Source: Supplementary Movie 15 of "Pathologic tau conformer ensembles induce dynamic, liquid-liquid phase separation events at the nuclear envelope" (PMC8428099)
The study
The authors add brain fractions containing misfolded tau from aged TgTauP301L mice (human tau mutation P301L) to cultured reporter cells, a treatment called seeding, and study the tau inclusions and how they relate to cell physiology.

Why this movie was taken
It belongs to the part asking whether tau inclusions affect the condition of the cells carrying them. The cells are a HEK293-derived line (DS1) stably expressing the four-repeat domain of human tau with two disease mutations, fused to YFP (4RD-YFP). Greyscale shows YFP, so brighter means more tau reporter; there is no separate marker for nucleus or membrane. The caption says cells of interest have tau inclusions at the nuclear envelope and beside the nucleus. Live confocal imaging, single panel, seeded cells only; the methods give 6 days after seeding as the usual start. 91 frames, 10 min apart; printed clock (h:min) runs 00:00 to 15:00. Scale bar 10 µm per the movie caption (the related figure legend says 20 µm).

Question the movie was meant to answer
What happens over 15 h to seeded cells that carry tau inclusions?

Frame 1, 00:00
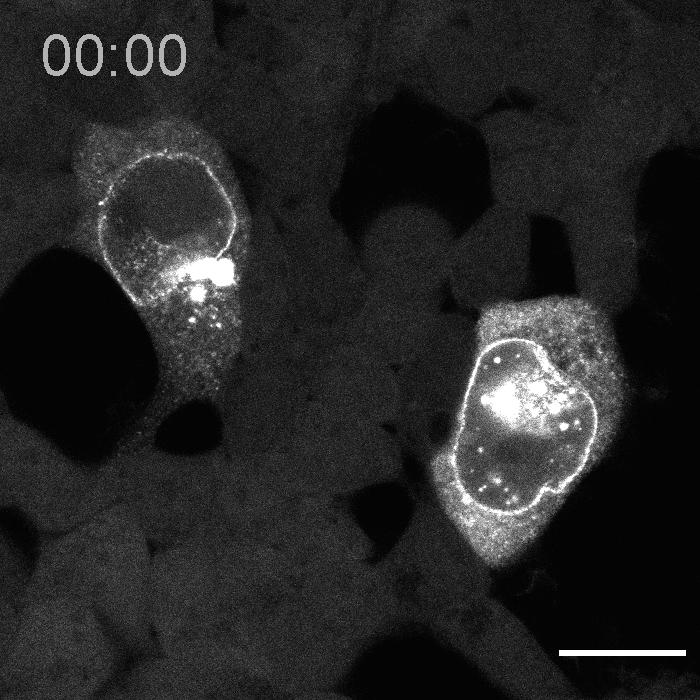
These HEK293-derived cells make 4RD-YFP, the microtubule-binding repeat domain of tau carrying mutations that make it prone to aggregate. Without seeds, the reporter normally stays soluble and spreads through the cell. Misfolded tau from the mouse brain fractions can act as a template that recruits this soluble pool into growing inclusions, and the movie asks whether cells carrying them stay viable over 15 h.

Most neighbours still hold dim, even reporter with no inclusions in this plane, so conversion is patchy across the culture. Two cells are clearly converted. In both, tau outlines the nucleus as a thin, bright, slightly beaded rim, consistent with assembly at the nuclear envelope. The cell on the left also has a dense clump beside its nucleus with smaller deposits nearby, perhaps collected there like an aggresome. In the other, the nucleus is indented and a large granular mass and scattered puncta lie within the rim's outline; without a nuclear marker, they could be intranuclear or in cytoplasm folded into the nucleus.

Both converted cells are brighter than their neighbours even outside the inclusions, perhaps from higher expression or slower clearance of the reporter. Neither is blebbing or fragmenting, so both appear intact despite their heavy tau load.

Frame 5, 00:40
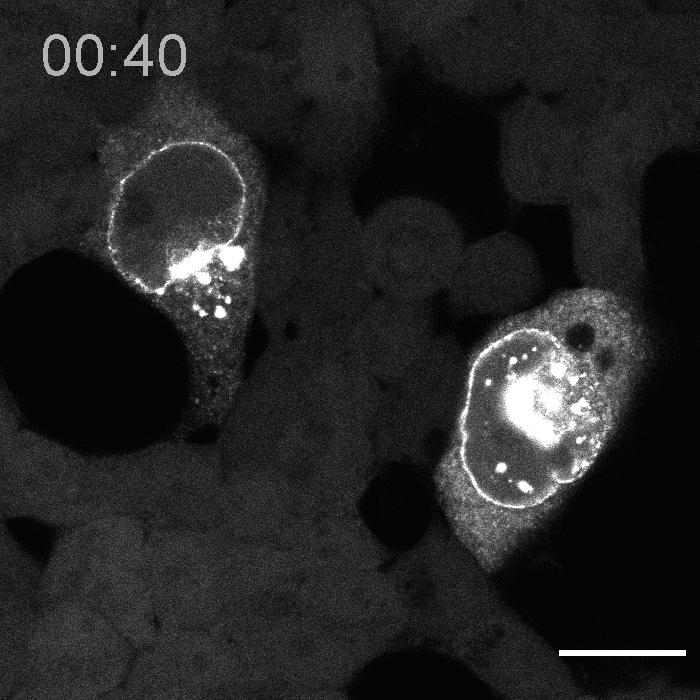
In the right-hand cell, the large tau mass now looks more like a juxtanuclear deposit pressed into the nucleus than one enclosed by it. The envelope-associated tau rim facing the cytoplasm has become broken and granular, and the mass's puncta run out toward the cytoplasm there. The opposite rim stays smooth. The nucleus probably turned or shifted through the optical plane, exposing the mouth of the indentation, so rupture of the envelope need not be involved. Smaller deposits remain against dim, apparently nucleoplasmic background and could be truly intranuclear; at one end, several faint puncta give way to two bright ones, by fusion or a focus change.

Dark, reporter-excluding vacuoles also become distinct in this cell's cytoplasm, perhaps swollen endolysosomes or macropinosomes, and an early sign to follow.

In the left cell, the clump is more sharply resolved in a nuclear hollow, with an otherwise continuous rim. Neither cell blebs or collapses, so both still look viable.

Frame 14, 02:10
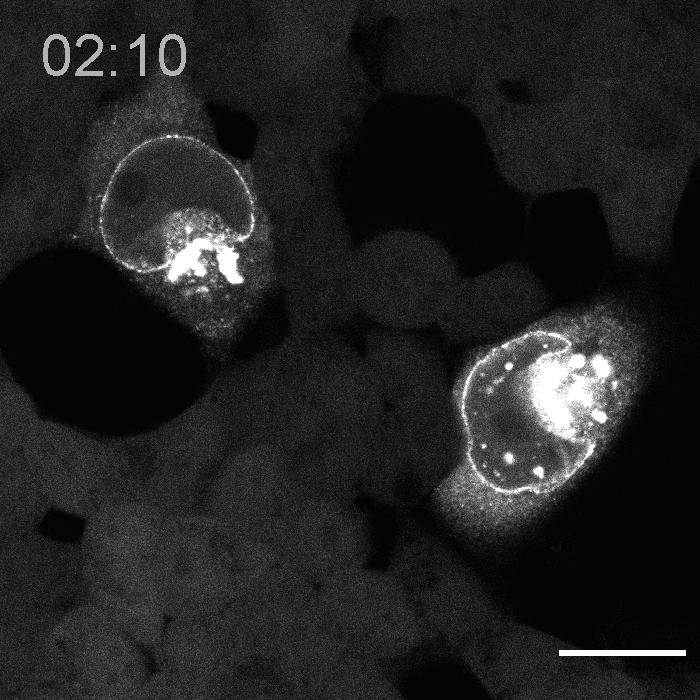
Both cells are gathering tau into a single deposit beside the nucleus, and both nuclei now curve around it. In the left cell, separate cytoplasmic deposits draw in and merge with the clump, while the cell's long tail retracts, mostly after 01:20. Dynein transport toward the centrosome, as in aggresome formation, could do this, but the shortening of the cell may also crowd the deposits together. The hazy, granular tau in the notch could be small assemblies or tau-coated envelope cut at a grazing angle.

In the right cell, the tau rim now ends at two lips around the mass, which supports a cytoplasmic deposit in a nuclear fold. Fine puncta on its outer side have given way to fewer, larger ones, probably by coalescence. The two larger nuclear puncta persist, strengthening the case that they are intranuclear.

This cell's vacuoles enlarge, regroup and fade from this plane, so they do not show progressive decline. Neither cell shows blebbing or fragmentation.

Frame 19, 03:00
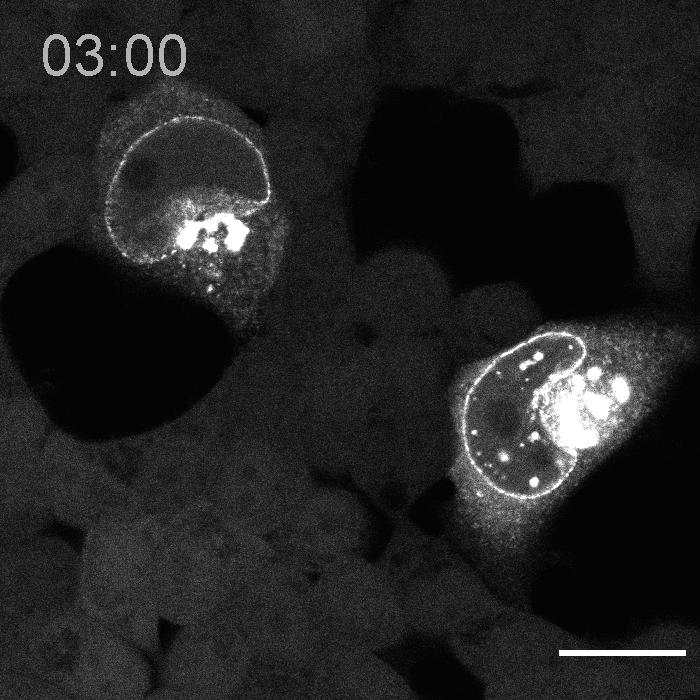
The right-hand cell's nucleus now reads clearly as a kidney-shaped body folded around a cytoplasmic tau deposit. From about 02:40 the envelope-associated tau rim can be followed inward from both lips, and a beaded, wrinkled border separates much of the mass from nucleoplasm. This further weakens the idea of envelope rupture. The nucleus could be indented by the deposit itself or by cytoskeletal forces around the centrosome; turning through the optical plane probably helps reveal the fold.

Inside the nucleus, discrete tau deposits persist away from this border, including a short chain near one end that sharpens early and then stays. A dim, rounded area between them is probably a nucleolus excluding the reporter. This cell also extends a tapering cytoplasmic process, so it remains motile.

In the left cell, the clump's lobes tighten into a compact arch of lumps beside a broader nuclear hollow, though small cytoplasmic puncta remain, so collection is incomplete. Neither cell shows signs of dying.

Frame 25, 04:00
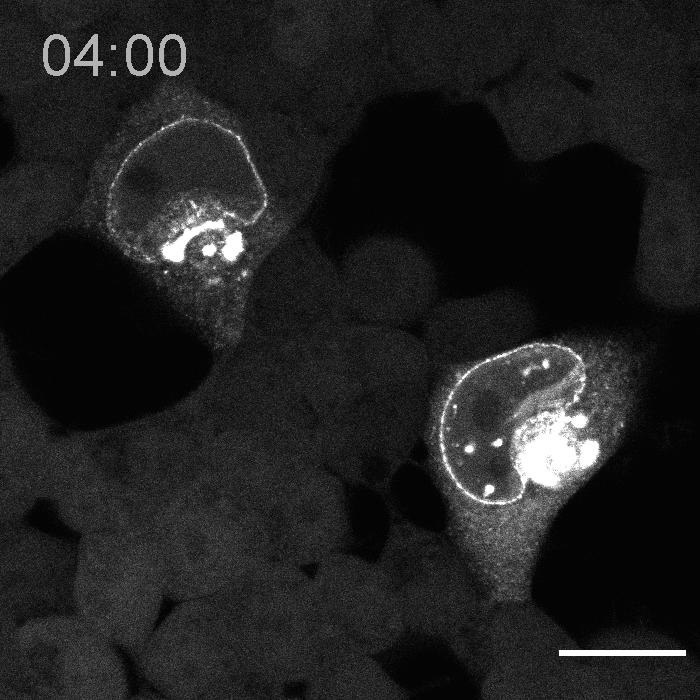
In the right-hand cell, the juxtanuclear tau is packing into a rounder, denser body. Its separate lobes crowd together, mostly by 03:30, and the body settles toward one lip of the nuclear fold, leaving a couple of satellite deposits on its cytoplasmic side. The larger nuclear puncta largely keep their arrangement while the body shifts past them, which further supports two separate compartments; several faint puncta come and go, probably with focus.

The wrinkled, tau-coated envelope in the fold gives way to a smoother, hazy band by 04:00. This is probably envelope seen obliquely as the nucleus turns or its folds relax. The cell also lengthens one cytoplasmic process and pulls in the opposite one, so its cytoskeleton still drives shape change.

In the left cell, the lumps join into an arch lining the nuclear hollow, with one deposit inside its curve. The arch could surround the centrosome, as aggresomes often do, but nothing here marks it. Neither cell blebs or fragments.

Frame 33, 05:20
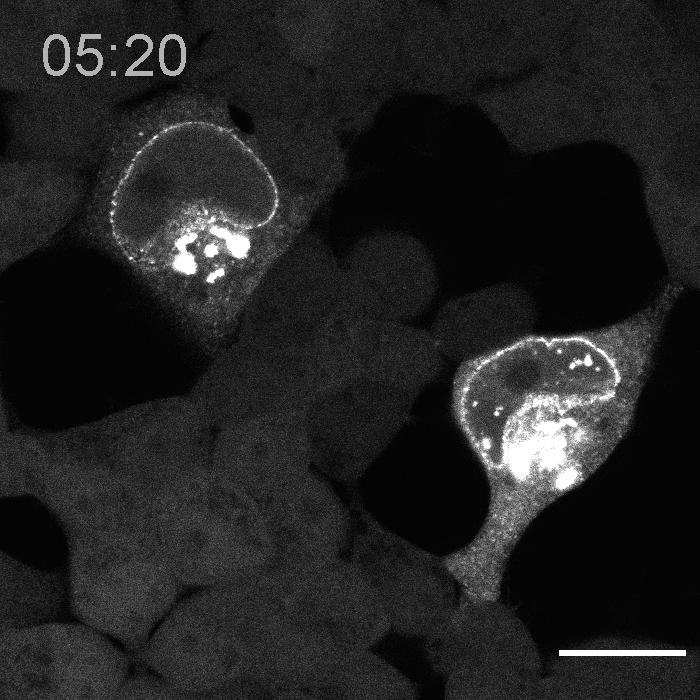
The right-hand cell is pulling into a spindle shape while staying anchored at both ends. A dark gap widens beside it, a fine strand spans the gap at 05:00 and 05:10, and one process narrows into a stalk as the opposite end tapers outward. The strand is not seen at 05:20, through loss or a focus change. Traction and partial loss of neighbour contacts probably drive this, although an unlabelled cell pushing in could also fill the gap.

Its nucleus shortens, and by 05:20 the outer tau-coated rim is beaded and puckered, suggesting slack envelope. The rim along the fold resolves into a nearly continuous border, again separating the main deposit from nucleoplasm. That deposit now appears as a looser group of lumps, so the compaction noted at 04:00 was not lasting, or partly reflected viewing angle. Of the paired nuclear puncta, one fades around 04:50 and only small spots remain nearby, probably through focus.

In the left cell, the arch separates into lumps ringing the central deposit, so it was not firmly fused. Neither cell blebs or fragments.

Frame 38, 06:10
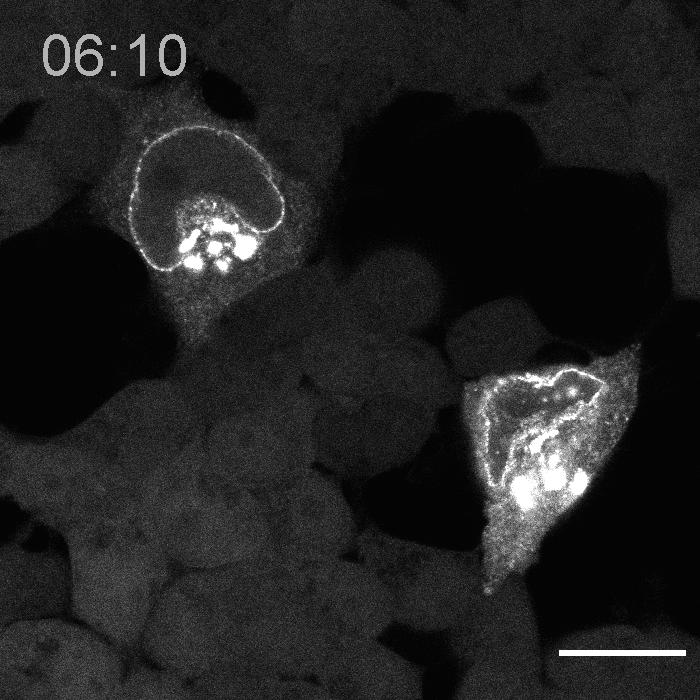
The right-hand cell has begun to shrink and its nucleus is buckling, the first real sign that its condition may be failing. Until about 05:40 the nucleus keeps its smooth kidney shape. By 06:00 the tau-coated rim is ragged and studded with puncta, and by 06:10 it encloses a smaller, angular nucleus. The cell's area falls by nearly a fifth between 05:50 and 06:10 as it pulls in both processes and its fine side strand, and its cytoplasm brightens by about a tenth, as expected if water loss concentrates the reporter.

Early apoptotic shrinkage is probable, but strong contraction after detachment, or prophase, which also folds the envelope, remains possible. The nucleolus-like area is fainter but still visible and several nuclear deposits remain, so nothing shows the nucleolar breakdown expected as prophase ends. The rim is still largely continuous, so nothing shows envelope rupture. The main deposit separates into distinct lumps, perhaps as contraction rearranges the cytoplasm.

The left cell, with a similar inclusion pattern, keeps a rounded nucleus while its lumps close into a rosette around the central deposit. Tau load alone therefore does not set the timing.

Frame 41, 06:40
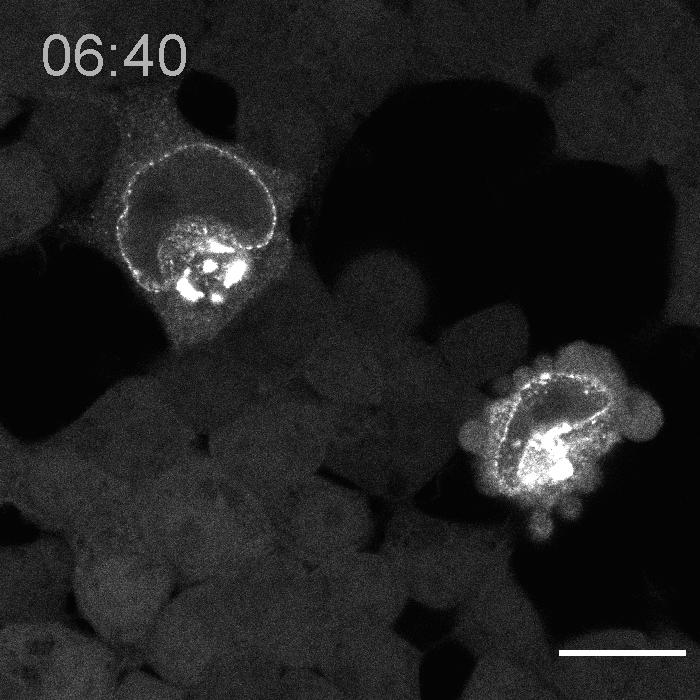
The right-hand cell has entered violent blebbing, making apoptosis the leading explanation for the shrinkage that began by 06:10. Its first blebs appear at 06:20 while both tapered ends are still partly drawn out. Some are gone or replaced by 06:30, and by 06:40 the cell is rounded and ringed with larger ones. Such turnover suggests active actomyosin pressure, in apoptosis typically driven by caspase-activated ROCK1, though detachment alone can also cause blebbing. The blebs fill with smooth, diffuse reporter while the inclusions stay behind, crowded into the nuclear fold. Because the blebs hold that soluble pool, the plasma membrane is probably not yet grossly leaky.

The nucleus is deeply notched at 06:20, then smooths. Its tau rim remains traceable and the nucleoplasm stays darker than the cytoplasm, so the envelope has not broken down. Persistence of the envelope makes mitotic entry less likely.

The left cell rearranges its rosette but neither shrinks nor blebs.

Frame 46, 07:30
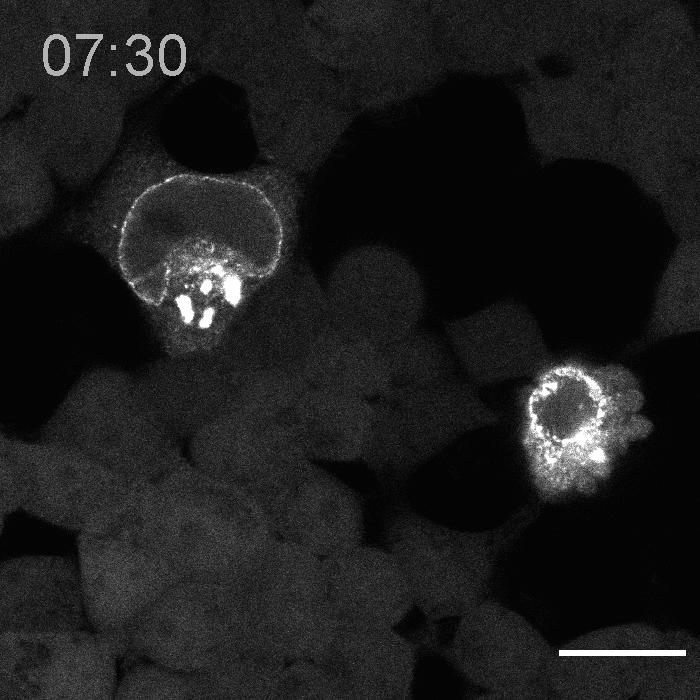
The right-hand cell stays in sustained blebbing while its nucleus buckles, which strengthens apoptosis over transient contraction or mitosis. Blebs keep changing size and position, so the actomyosin cortex is still active, and they retain diffuse reporter, arguing against gross membrane leakage.

Its nucleus is squeezed and folded at 06:50, broad and angular at 07:00, then two-lobed at 07:10, with a small, rounded profile by 07:30. Such swings between frames are too large and irregular to be steady shrinkage, so rolling of the cell through the optical plane probably explains much of them and nuclear collapse cannot be concluded. The smaller lobe could be one limb of the kidney-shaped nucleus or a bud pinching off. From 07:10 the tau rim is thick and lumpy, with clumps projecting inward, as expected if a tau-coated envelope crumples around shrinking, perhaps condensing chromatin. The rim still encloses darker nucleoplasm. The main deposit is less prominent by 07:30, probably broken up or out of plane.

The left cell's rosette loosens again and one nuclear lip folds, but it neither shrinks nor blebs.

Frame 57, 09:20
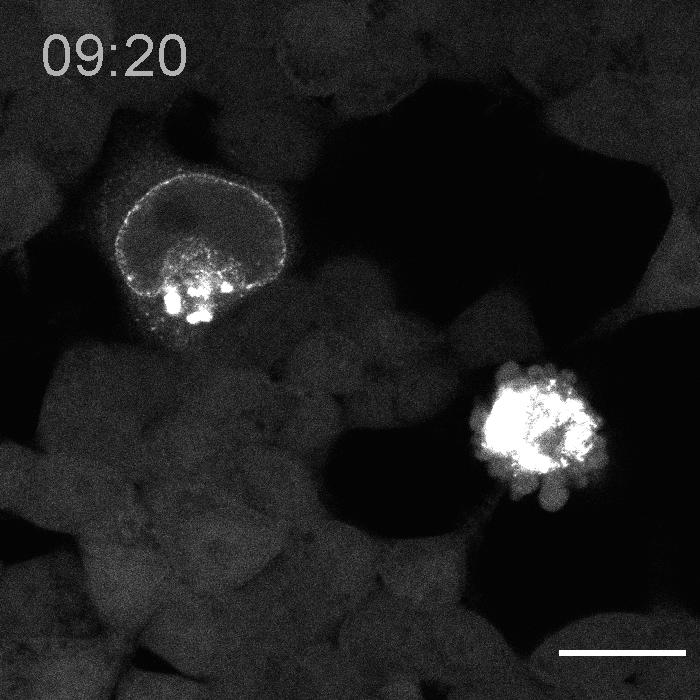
The right-hand cell is losing its internal order while its cortex stays active, as expected in advanced apoptosis. At 07:50 its nucleus still shows a broad, round profile inside the thick tau rim. By 08:10 no clear nuclear outline remains in this plane, and from 08:20 onward dense, granular tau surrounds only shrinking or slit-like darker patches. The tau-coated envelope has probably crumpled or fragmented around a condensing nucleus, though rolling and grazing sections contribute, and breach of the envelope cannot be shown.

Large blebs give way to many smaller ones, with finger-like protrusions at 09:00. Most hold dim, diffuse reporter, so gross membrane leakage still looks unlikely. At 08:50, however, one compact, very bright tau deposit sits in the outermost bleb of a short chain, so inclusions are not wholly kept out of blebs. It is gone by 09:00, when the chain is shorter; withdrawal, shedding or a focus change would each explain that. About three hours of rounding without division further weakens mitosis.

The left cell's deposits merge and separate again and its folded nuclear lip opens out, but it keeps an intact rim and does not bleb.

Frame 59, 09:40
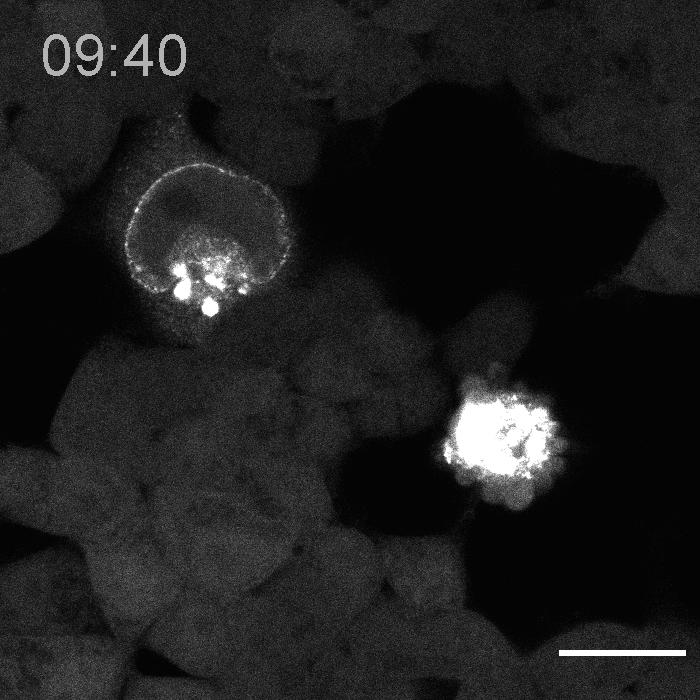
The right-hand cell is still in the blebbing phase of what is probably apoptosis, with its inclusion-filled core closing further. Its darker internal patch narrows through 09:30 and by 09:40 is reduced to small gaps among dense tau. This fits continued crumpling of the tau-coated envelope, though rolling or saturated signal could hide remaining nucleus. Granular tau also reaches the cell edge on one side, so the deposits are no longer confined centrally. The blebs still exchange, but the cell outline now changes only about half as much between frames as it did around 08:40, so cortical activity is easing. They hold dim, diffuse reporter, so gross membrane leakage remains unlikely. The rounded body shifts about 3 µm toward its neighbours, probably because its adhesion is weak, while a nearby cell withdraws the thin process that had spanned the adjacent gap.

The left cell keeps an intact rim and a smooth cytoplasm, and its outgrowth opposite the inclusions becomes more distinct. Its deposits regroup, the outermost becoming a compact round body by 09:40, so inclusion remodelling continues without visible signs of death.

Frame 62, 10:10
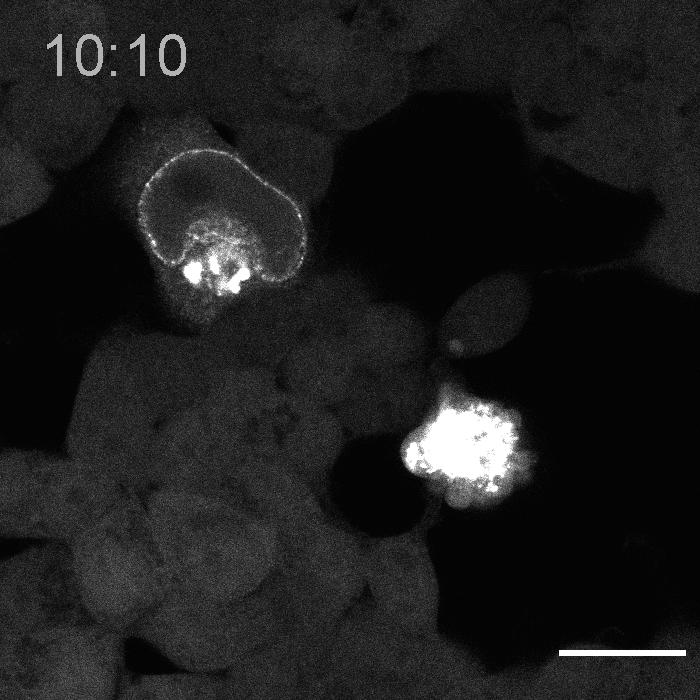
The right-hand cell is probably starting to break into apoptotic bodies as its blebbing slows. A bleb at its edge separates at 09:50 and is left as a small, dim sphere at the tip of the oval neighbour, a few micrometres away by 10:10. The neighbour has either bound or engulfed it; one confocal plane cannot tell which. The sphere holds only diffuse reporter, so no inclusion transfer is shown.

Several remaining blebs keep their places from 10:00 to 10:10, suggesting weaker cortical contraction. Granular tau, excluded from the first blebs, now fills a lobe on the side toward which the body drifts about 3 µm. A slender process from another neighbour still reaches its base, so it is not wholly detached. Surviving blebs retain reporter, against gross leakage.

The left cell's nucleus bends more deeply around its deposits, one side flattening and a lip lengthening. The outermost deposit rejoins the cluster, while the smooth rim and cytoplasm suggest continued viability.

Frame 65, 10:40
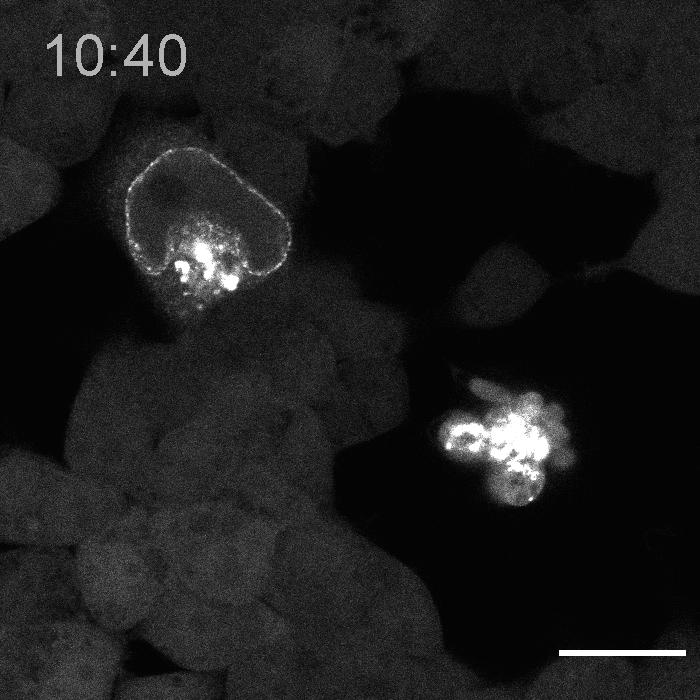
The right-hand cell is becoming lobed as its cortex picks up again, a shape that can precede break-up into apoptotic bodies. Its blebbing stays nearly at a standstill until 10:20. By 10:30 it has lost the neighbour's process at its base, lies farther from the cell sheet and pushes out a finger-like protrusion. It is not wholly free, because at 10:40 a fine thread runs from near the finger toward the sheet, perhaps a retraction fibre. By then constrictions divide it into a granular core, a lobe with tau clumped around a darker centre, and a rounder lobe of mostly diffuse reporter with a few puncta. Inclusions are thus being shared among lobes, though no lobe has clearly separated. The darker centre could be a nuclear fragment inside tau-coated envelope or just cytoplasm between deposits. Retained diffuse reporter still argues against gross leakage.

The sphere at the oval neighbour's tip fades by 10:20 and is gone by 10:30, most simply by leaving the plane; uptake remains unproven.

The left cell regroups deposits deeper in its nuclear hollow, with an intact rim and no blebs.

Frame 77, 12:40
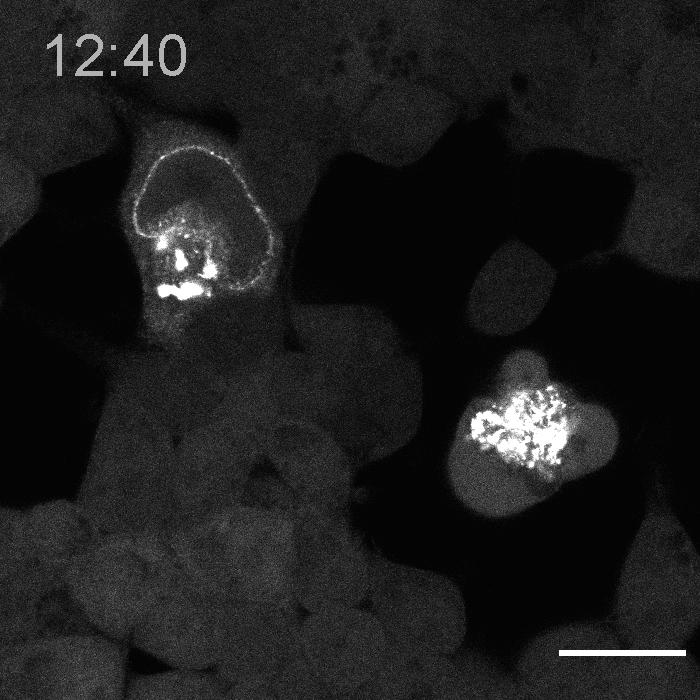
The right-hand cell is passing from rapid blebbing into swelling, probably as its cortex weakens and water enters, a step toward secondary necrosis after apoptosis. It still throws out fingers until about 11:20, and fine threads join it to neighbouring cells. At 11:00 a small reporter-filled sphere appears at the edge of the neighbour one thread points to, and from 11:50 one bleb is drawn into a taper toward the oval neighbour, leaving a fragment of its stalk by 12:10. The dying cell probably supplies such vesicles, but uptake is not shown.

From 11:40 blebs become fewer and rounder, and from 12:00 one expands and merges with its neighbours; the profile grows by about a third between 11:10 and 12:40. Flattening could also widen it, but no nuclear outline returns. The lobes seen at 10:40 are drawn back into one body, so the cell did not divide into apoptotic bodies. The tau stays as a packed granular mass while the swollen blebs hold smooth, dimmer reporter, through dilution or slow leakage rather than gross rupture.

The left cell's nucleus narrows and extends one limb around its deposits, the outermost of which line up as a bar by 12:20. Its rim and cytoplasm remain intact, so it outlasts its neighbour despite similar inclusions.

